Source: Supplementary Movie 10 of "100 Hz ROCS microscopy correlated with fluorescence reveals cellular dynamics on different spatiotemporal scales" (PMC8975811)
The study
The authors improve rotating coherent scattering (ROCS) microscopy, a label-free method in which a laser beam circles the sample at an oblique angle and the backscattered light is summed over one 10 ms turn. They use it, sometimes alongside fluorescence, to film fast motion in several kinds of living cell.

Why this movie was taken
It is part of the work on filopodia of J774 mouse macrophages, with no drug treatment described. It is a single-panel magnified region (ROI 2) from a larger recording of two cells. Illumination is by total internal reflection, so mainly the outer cortex near the coverslip is seen (about 0.2-0.3 µm deep). Colour is not a label: black through red and yellow to white shows increasing scattered-light intensity. Recording was at 100 Hz with about 160 nm resolution; the printed clock runs from 0.00 to 39.92 s. The file repeats images. Scale bar 2 µm.

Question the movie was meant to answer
How do filopodia at the edge of a macrophage behave over time, and how does movement compare along their length?

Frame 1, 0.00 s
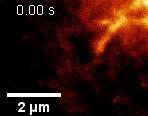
The macrophage probes its surroundings with filopodia, thin membrane fingers stiffened by a bundle of parallel actin filaments. In other cells, formins and Ena/VASP proteins add actin at the tip while myosin-driven retrograde flow draws the bundle back toward the cortex, so length depends on the balance between the two. Macrophages are known to use these fingers to catch particles and pull them in. The base is anchored in the cortical actin, while the shaft and tip, unless stuck to the glass, can be bent by thermal forces and by cortical motors. The recording asks whether base, shaft and tip move together or separately.

At the start, the macrophage already has one protrusion out: a nearly straight process about 1.5 µm long and roughly 0.3 µm wide runs from the strongly scattering cell margin into cell-free space. Its clear signal under evanescent illumination places it within a few hundred nanometres of the coverslip, though that does not prove adhesion. Scattering weakens from base to tip, perhaps because the process thins or lifts away distally. A short bright spur beside the base could be a second protrusion or a cortical fold. Fainter patches farther out may be thin membrane or background interference. One frame cannot say whether the filopodium is growing, retracting or stationary.

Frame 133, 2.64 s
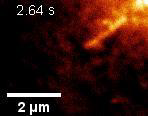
The filopodium pivots sideways about a nearly fixed root, so its shaft and tip are mobile while its base stays anchored. The tip travels about 0.4 µm toward the spur side and the shaft turns by roughly 15-20°, whereas the bright proximal segment moves much less and the neighbouring spur stays put. Motion is uneven: a quick first swing within half a second, little change until about 1.6 s, a larger swing by 1.8 s, a small return by 2.3 s, then outward again. This partial reversibility argues against a tip held firmly to the glass.

Thermal bending of a crosslinked actin bundle this short should be smaller, so the hinge near the root is probably compliant, or motors tug or twist the bundle. In other cells, lateral filopodial movement persists when myosin II is blocked but falls when myosin V is depleted, and the actin core can twist actively (PMC8960877), so force need not come from the cortex. The filopodium also becomes about 0.1 µm longer. Almost none of that appears in the first half second; it accrues gradually, at about 0.05 µm/s, which tip actin assembly can supply.

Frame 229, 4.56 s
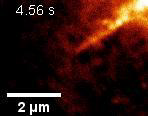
The filopodium now lengthens along its own axis while its sideways swinging subsides to several degrees. Its visible tip reaches about 0.3 µm farther, advancing through most of the interval and moving a little faster, by about 0.1 µm, in the last third of a second. The mean rate is about 0.17 µm/s. Filopodia of other cells extend at roughly 0.05-0.07 µm/s on average (PMC6689027, PMC5651867), so this is quick but not out of reach for tip actin assembly in a warm macrophage.

The advance is not followed by any retreat, which favours real growth over a tip that merely tilts in and out of the evanescent field, although some flattening toward the glass could add to it. The blunt end becomes a thin, faint taper, as a narrower new tip would. The root and spur remain in position, supporting an anchored base.

Near 4.3 s the cortex around the root changes as well: scattering at the root strengthens while the margin beside it dims. The cortex has probably rearranged or shifted its height there, although interference could also do this.

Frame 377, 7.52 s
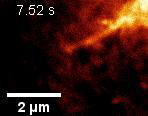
The filopodium keeps lengthening until about 6.6 s and then pauses, its free swinging much reduced. The tip gains about 0.35 µm over the interval, roughly 0.12 µm/s on average and somewhat faster near 5.0-5.3 s. It again gives up almost none of this ground, as expected if actin is being added at the tip and not balanced by rearward flow. The shaft turns by only about 5° toward the spur side before partly returning.

From about 5.5 s a small scattering spot marks the end. A faint patch already lay at this place, with a dark strip just nearer the cell, before the filopodium arrived. The spot and the dim stretch behind it are therefore probably shaped by this fixed background adding to the filopodium's own scattering, so they are weak evidence for a tip adhesion or for an arched bundle. The pause itself could still mean a brief contact with the glass or a balance between assembly and retrograde flow.

The root stays in line while the adjoining cortex scatters over a broader area, possibly from cortical spreading or closer apposition.

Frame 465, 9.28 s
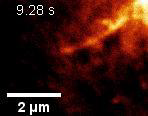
The macrophage brings a second, far more mobile finger into view beside the first. Next to the first filopodium's root a short stub shows near 7.84 s, is lost at 8.00 s, returns at 8.16 s, and by 8.32 s is a sharp rod reaching about 0.9 µm from its root. No known actin assembly could build that in a third of a second, so a filopodium already present above the glass probably swung down into the evanescent field.

It then sweeps and flickers. It looks split at 8.40 s, is sharp again by 8.48 s, and by 8.72 s has turned about 15° toward the first filopodium. It broadens at 8.96 s, sharpens at 9.04 s, and is a dim haze about 0.6 µm wide at 9.28 s. Sideways motion during the exposure, lifting away from the glass, or both explain this better than disassembly.

The first filopodium holds its length until about 8.6 s, then advances by roughly 0.15 µm while its end bends about 0.1 µm toward the spur side. Growth therefore resumes, any contact at its tip was not a firm stop, and the two neighbours move independently.

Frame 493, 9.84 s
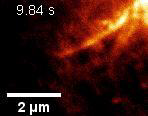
The macrophage's second filopodium swings rapidly about its root while the first lengthens. The haze at 9.28 s was not disassembly: a sharp rod returns by 9.36 s, too soon for an actin bundle to be rebuilt. At 9.44 s it reaches about 1.4 µm from its root, farther than before, and by 9.60 s it points roughly 25° closer to the first filopodium, its tip having moved about 0.5 µm in 0.16 s. It blurs again by 9.68 s and is a dim band at 9.84 s. That swing is about 3 rad/s, faster than the periodic 1.2 rad/s sweeping reported for macrophage filopodia (PMC8960877). Fast, reversible pivoting with some lifting off the glass fits best, probably thermal motion on a compliant root, perhaps with active twisting.

The first filopodium's visible end reaches about 0.17 µm farther, mostly between 9.4 and 9.7 s, and its tip shifts sideways by about 0.1 µm. At about 0.3 µm/s this is fast for assembly alone. The end may have flattened toward the glass, or may simply show better once it has passed a slightly darker strip of background. The dim gap farther back stays in place and brightens only slightly.

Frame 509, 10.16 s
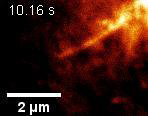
The macrophage's second filopodium keeps pivoting on its root, fading almost to haze at 9.92 s and returning as a distinct rod by 10.00 s. It sharpens and leans toward the first filopodium at 10.08 s, then swings away by roughly 10-15° by 10.16 s, carrying its tip about 0.3 µm in 0.08 s. This second loss and recovery within a second strengthens the case for an intact bundle moving in and out of the evanescent field. A rough estimate for a 1 µm rod on a soft hinge in water puts thermal wandering on this tenths-of-a-second scale, so motors are not required, though they could bias it.

The rod flares into a broad fan near its root at 10.16 s, probably through motion during the exposure or cortex settling closer to the glass.

The first filopodium's tip stays within about 0.1 µm, and the dim stretch behind it keeps its place and nearly its depth. That steadiness beside a violently moving neighbour shows that the disturbance is local to the second finger's own root and shaft.

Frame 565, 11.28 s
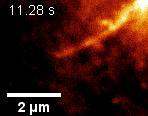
The macrophage's second filopodium spends most of this second out of sharp view but is not gone. Its rod dims by 10.32 s, becomes haze by 10.56 s, partly returns by 10.72 s along nearly its old line, then dissolves again by 10.88 s. At 11.20 s a thin rod flashes back, displaced away from the first filopodium and reaching about 1.8 µm from its root, and at 11.28 s it survives mainly as a faint streak and end spot within a diffuse band. The bundle is therefore still intact. It has swung away and mostly lifted, and its root may also have shifted with the cortex.

The second finger's visible reach has roughly doubled since it first appeared as a rod about three seconds earlier. About 0.3 µm/s is well above the usual filopodial extension rate, so more of an existing bundle has probably come down into the evanescent field, with growth as a possible contributor.

The first filopodium's tip gains a little under 0.1 µm, about 0.07 µm/s, which tip assembly can supply. Its root and spur stay in place.

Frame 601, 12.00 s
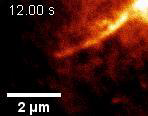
The macrophage's first filopodium is almost still. Its tip gains about 0.02 µm in 0.7 s, within measuring error, so this short stretch cannot say whether assembly has paused or merely slowed. The shaft looks slightly more continuous by 12.00 s, but the dim stretch behind the distal segment remains at the same place, as it would if it belonged to the fixed background there and not to a changing bend of the bundle.

The second filopodium does not return as a clear rod. Its diffuse band dims by 11.52 s, leaving at most a weak streak turned away from the first filopodium, and stays weak and shifting afterwards. It has probably lifted beyond the evanescent field, but retraction is harder to exclude than during its earlier, briefer absences.

The spur keeps its position but fluctuates in strength and ends more diffuse. It could be a small fold or short protrusion moving vertically, though interference could also do this.

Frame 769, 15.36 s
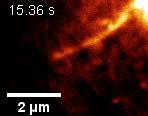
The macrophage's first filopodium is in a slow phase, creeping outward without retracting. Its visible end gains just under 0.1 µm in 3.4 s, about 0.025 µm/s, a small fraction of its pace in the first ten seconds. Tip assembly and rearward flow may now nearly balance, or both may be slow.

The tip drifts sideways by less than 0.1 µm and largely returns, while the middle of the shaft bows by a similar amount and the root holds still. For a crosslinked bundle now about 3 µm long, thermal bending alone could produce this. The early swings of about 0.4 µm required a soft hinge, so the root has probably stiffened or weak distal contact now limits the motion. The dim gap behind the distal segment stays at the same place. Because a dark strip lay there before the filopodium arrived, the gap probably marks fixed background and says little about inward actin flow.

The second filopodium has not returned as a clear rod, making retraction more plausible, though it could remain above the evanescent field.

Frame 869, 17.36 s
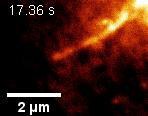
The macrophage's first filopodium continues its slow creep, gaining about 0.05 µm in two seconds, while scattering from its root and nearby cortex changes. The dim distal gap persists at the same place, as expected if it belongs to the fixed background, so it does not report whether actin is flowing inward.

Near the cell, the darker notch between root and margin partly fills from about 16.0 s. From about 17.2 s the proximal shaft then brightens within a few tenths of a second, and by 17.36 s the spur, their junction and the surrounding haze all scatter more strongly. The tip and the cell-free background do not brighten with them, so a uniform illumination change is unlikely. The cortex and root have probably moved slightly closer to the glass, although interference or local thickening could look similar.

A diffuse patch also strengthens where the second filopodium used to swing. That finger could be dipping back toward the glass, but without a distinct rod, cortical movement is equally plausible.

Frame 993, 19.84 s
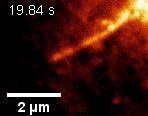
The macrophage's first filopodium creeps outward by less than 0.1 µm while scattering from its proximal half rises and partly falls again. From 17.5 s to about 19 s the proximal and middle shaft are about 15% brighter than before and the space between shaft and spur fills with diffuse scattering. The shaft looks thicker then, but its width at half height stays near 0.3 µm, so the bundle brightens without widening. The root stays in line and the tip moves sideways by less than 0.1 µm.

Brightening without widening fits a shaft, or membrane beside it, that sits slightly nearer the glass together with the adjoining cortex. It gives no sign that actin is added to the bundle, and interference could contribute.

By 19.84 s the haze around the root and the patch where the second filopodium swung are weaker and the spur is compact again. The closer cortical apposition suggested at 17.36 s was therefore at most temporary, and the second filopodium has still not returned.

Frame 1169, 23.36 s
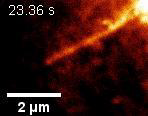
The macrophage's first filopodium speeds up along its own axis, ending the slow phase. Its tip barely moves until about 21.0 s, then reaches roughly 0.2 µm farther by 23.36 s, with a sideways wobble of about 0.1 µm near 22 s. That is nearly 0.08 µm/s, about three times the preceding creep and close to mean extension rates in other cells (0.05-0.07 µm/s; PMC6689027, PMC5651867), so tip actin assembly outpacing rearward flow explains it readily.

The shaft straightens too. Its slightly bowed middle comes into line by about 23 s, moving less than 0.1 µm, and the dim distal gap becomes shallower, leaving a nearly continuous line with a fainter, tapered end. Straightening so slight a bow adds only a few hundredths of a micrometre, so it cannot account for the advance. The root and spur stay in place. A moving tip also makes a fixed distal contact less likely.

The second filopodium has still not returned, and the haze over its former territory weakens slightly.

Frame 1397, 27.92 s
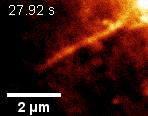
The macrophage's first filopodium keeps lengthening, and its newest, outermost stretch bends separately from the shaft. The tip reaches about 0.25 µm farther by 25.60 s, nearly pauses until about 26.0 s, then gains a further 0.15 µm by about 27.2 s before holding. Averaged over the interval this is about 0.09 µm/s, which tip actin assembly could supply. It gives back no length, unlike a tip that only dips toward the glass, so growth is the likelier cause.

From 24.88 to 26.40 s the last half micrometre angles roughly 20° off the shaft toward the spur side, then swings back into line by 27.92 s, while the inner shaft moves only a few hundredths of a micrometre. A thinner end with fewer filaments would bend this way under thermal forces, or a weak contact could deflect it briefly before releasing.

The cortex beside the root scatters more from about 25.6 s and shows a distinct ridge by 27.92 s, probably a fold nearing the glass, though the second filopodium's base is possible.

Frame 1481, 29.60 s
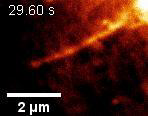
The macrophage's first filopodium now flexes along its distal third while the rest stays still. The outermost 1.3 µm swings toward the spur side by 28.48 s, back by about 28.8-29.0 s, then toward the spur side again by 29.60 s. The last stroke carries the tip about 0.25 µm and turns this segment by about 10°. The proximal two thirds of the shaft and the root move only one or two hundredths of a micrometre, so the bend lies partway along the bundle rather than at the root.

A rough estimate for about ten loosely coupled actin filaments gives thermal tip wandering near 0.1 µm, so heat could drive this without motors; tight crosslinking would make it smaller. Growth continues under the swinging: the visible end gains about 0.1 µm, roughly 0.06 µm/s, mostly after 29.1 s.

The tip shows as a compact spot at 28.48 and 29.60 s, at the spur-side limits of the swing. It may dip closer to the glass there, although a very faint background patch already lay at this distance. Its return after 28.48 s argues against lasting adhesion.

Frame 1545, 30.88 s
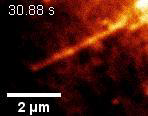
The macrophage's first filopodium keeps flexing in its distal third without measurable growth, while its root and proximal shaft stay anchored. The outer segment swings away from the spur side by about 0.1 µm before 30.00 s, drifts partly back by 30.48 s, then moves out again. By 30.88 s the tip has shifted nearly 0.2 µm, leaving the bundle almost straight. The bright patch at the segment's inner end stays put, so this is again bending partway along the shaft. Small, reversing motion of this size fits thermal flexing, although cortical tugging is not excluded.

The tip also shows as a compact spot at 30.00-30.24 s, away from the spur side, which weakens my suggestion that it dips toward the glass only at the spur-side limits.

Across the root from the spur, the cortical ridge condenses into a short bright patch from about 30.48 s. It is probably a fold nearing the glass; no second rod extends from it.

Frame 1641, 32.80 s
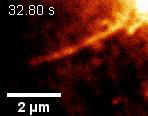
The macrophage's first filopodium flexes back toward the spur side without growing. Its tip holds until about 31.2 s, shifts roughly 0.1 µm by 31.5 s, then drifts to about 0.2 µm in total. The distal third turns by some 8° around the bright patch, which stays put with the proximal shaft, so the bend recurs at nearly the same place. A thinner or less crosslinked outer bundle would flex there under thermal forces. The slow, mostly one-way drift could also reflect gentle cortical pulling.

Across the root, the cortical patch becomes a short, pointed stub from about 31.8 s, its end reaching roughly 0.2 µm farther from the margin by 32.80 s. This weakens my view of it as a simple fold. It may be a new protrusion or the second filopodium's base returning to the evanescent field, although no long rod has appeared. Nearby cortex and root also scatter more broadly, so closer apposition to the glass probably contributes.

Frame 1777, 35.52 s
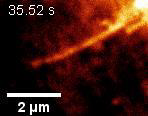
The macrophage's first filopodium keeps flexing distally without net growth, and its outer end again behaves as if it moves vertically as well as sideways. The outermost stretch almost fades at 33.28 s but returns by 33.68 s with a compact tip spot, too quickly for plausible actin disassembly and rebuilding. The tip swings away from the spur side by roughly 0.15 µm, drifting without a stop until about 34.5 s, when the bundle looks almost straight. It then recovers most of the shift by 35.52 s, restoring a gentle bend. This reversal favours thermal flexing over the steady cortical pull I suggested for the preceding drift, and the continuous drift shows no sign of the tip catching on the glass.

The inner two thirds of the shaft move sideways by only a few hundredths of a micrometre, so the bend remains distal. Across the root, the stub sharpens into a narrow ridge nearly parallel to the filopodium but gains no length. It could be a folded cortical edge or a filopodial base, so its apparent advance by 32.80 s was probably not sustained growth.

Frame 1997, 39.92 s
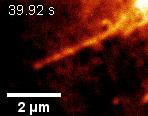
The macrophage's first filopodium ends the recording extended, flexing distally without growing. Its tip moves a further 0.1 µm toward the spur side by about 36.1 s, where the distal third is clearly curved and the end dims. It then swings about 0.25 µm away, most of it between 36.8 and 37.5 s, and stays within about 0.1 µm of an almost straight line afterwards. The dim stretch behind the tip is most obvious while the end is deflected and fades as it straightens, so the end probably tilts vertically too. Such reversals suit thermal bending and argue against a firm hold on the glass.

By 39.92 s the root and proximal shaft scatter less while the tip does not dim, and the notch between root and ridge partly fills. The cortex has probably shifted or lifted slightly, although interference remains possible.

Over the whole movie, the base stayed anchored while the distal part moved most. Length grew from about 1.6 to 3.7 µm, all of it in the first 31 s and with almost no retreat along the way, as tip assembly predicts better than tilting. The second filopodium never clearly returned after its last glimpse near 11.2-11.5 s, so its fate stays unresolved.

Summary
The macrophage extends filopodia, membrane fingers known to be stiffened by bundled actin and rooted in the cortex. Evanescent illumination shows only what lies near the glass, so apparent length reflects both tilt and growth. One filopodium, about 1.6 µm long at 0.00 s, pivoted toward its spur by roughly 15-20° within 3 s and kept lengthening, to about 2.7 µm by 9.84 s. It crept from about 10 to 21 s (0.03 µm/s), then gained roughly 0.7 µm by 30 s (0.08 µm/s). Its mean rate over 30 s, 0.07 µm/s, matches filopodial extension in other cells (0.05-0.07 µm/s; PMC6689027, PMC5651867), and it lost no more than about 0.04 µm on the way, so tip actin assembly is the likeliest cause. Between 7.84 and 11.28 s a second finger swung rapidly, repeatedly lost and regained a sharp outline, reached about 1.8 µm at 11.20 s, then faded and never clearly returned. From 28 s the first filopodium's distal third flexed back and forth. Growth stopped by about 31 s, and it ended at 39.92 s about 3.7 µm long; no sustained retraction was seen.

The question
The movie answers largely for one filopodium. It elongates in phases while its end searches sideways. Movement rises along its length: from 28 s on, sideways wandering is about 0.01-0.02 µm over most of the shaft, about 0.04 µm half a micrometre behind the tip, and 0.06-0.08 µm near the tip, which swings 0.15-0.25 µm. Early on the whole shaft pivoted near its root instead, the tip travelling about 0.4 µm by 2.64 s. Neighbours can differ sharply, as at 9.28-10.16 s. The movie cannot show actin, cannot separate thermal motion from motors, and cannot tell lifting from retraction of the second finger. Bright patches and gaps along the shaft coincide with faint background already present before the tip arrived, so they are poor evidence for adhesion, arching or actin flow.

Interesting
1. Growth behaves like a ratchet: the tip advances at 0.11 µm/s over 0-10 s, 0.03 µm/s over 10-21 s and 0.08 µm/s over 21-30 s, hardly ever stepping back. Tilting alone should reverse. Confidence in net growth is fairly high, though brief jumps such as 9.4-9.7 s may be optical. Labelled actin or a tip marker such as VASP, with latrunculin, would test it.

2. Tip searching and growth partly go together. The tip was nearly still (about 0.03 µm wandering) during the slow phase and mobile in both faster phases, yet after 31 s it kept searching without growing. A freshly added, flexible end would explain the link, and a stop in assembly its later loss. One filopodium cannot establish this; many would be needed, with fascin imaging to test whether the end is less crosslinked.

3. The second finger's tip moves about 0.5 µm in 0.16 s (9.44-9.60 s), roughly 3 rad/s, faster than the periodic sweeping of 1.2 rad/s reported for macrophage filopodia (PMC8960877). Thermal pivoting on a compliant root is plausible, with moderate confidence. Tracking at the full 100 Hz, with ATP depletion or loss of myosin V or X, could separate heat from motors; membrane fluorescence at greater depth would show whether it lifted or retracted.

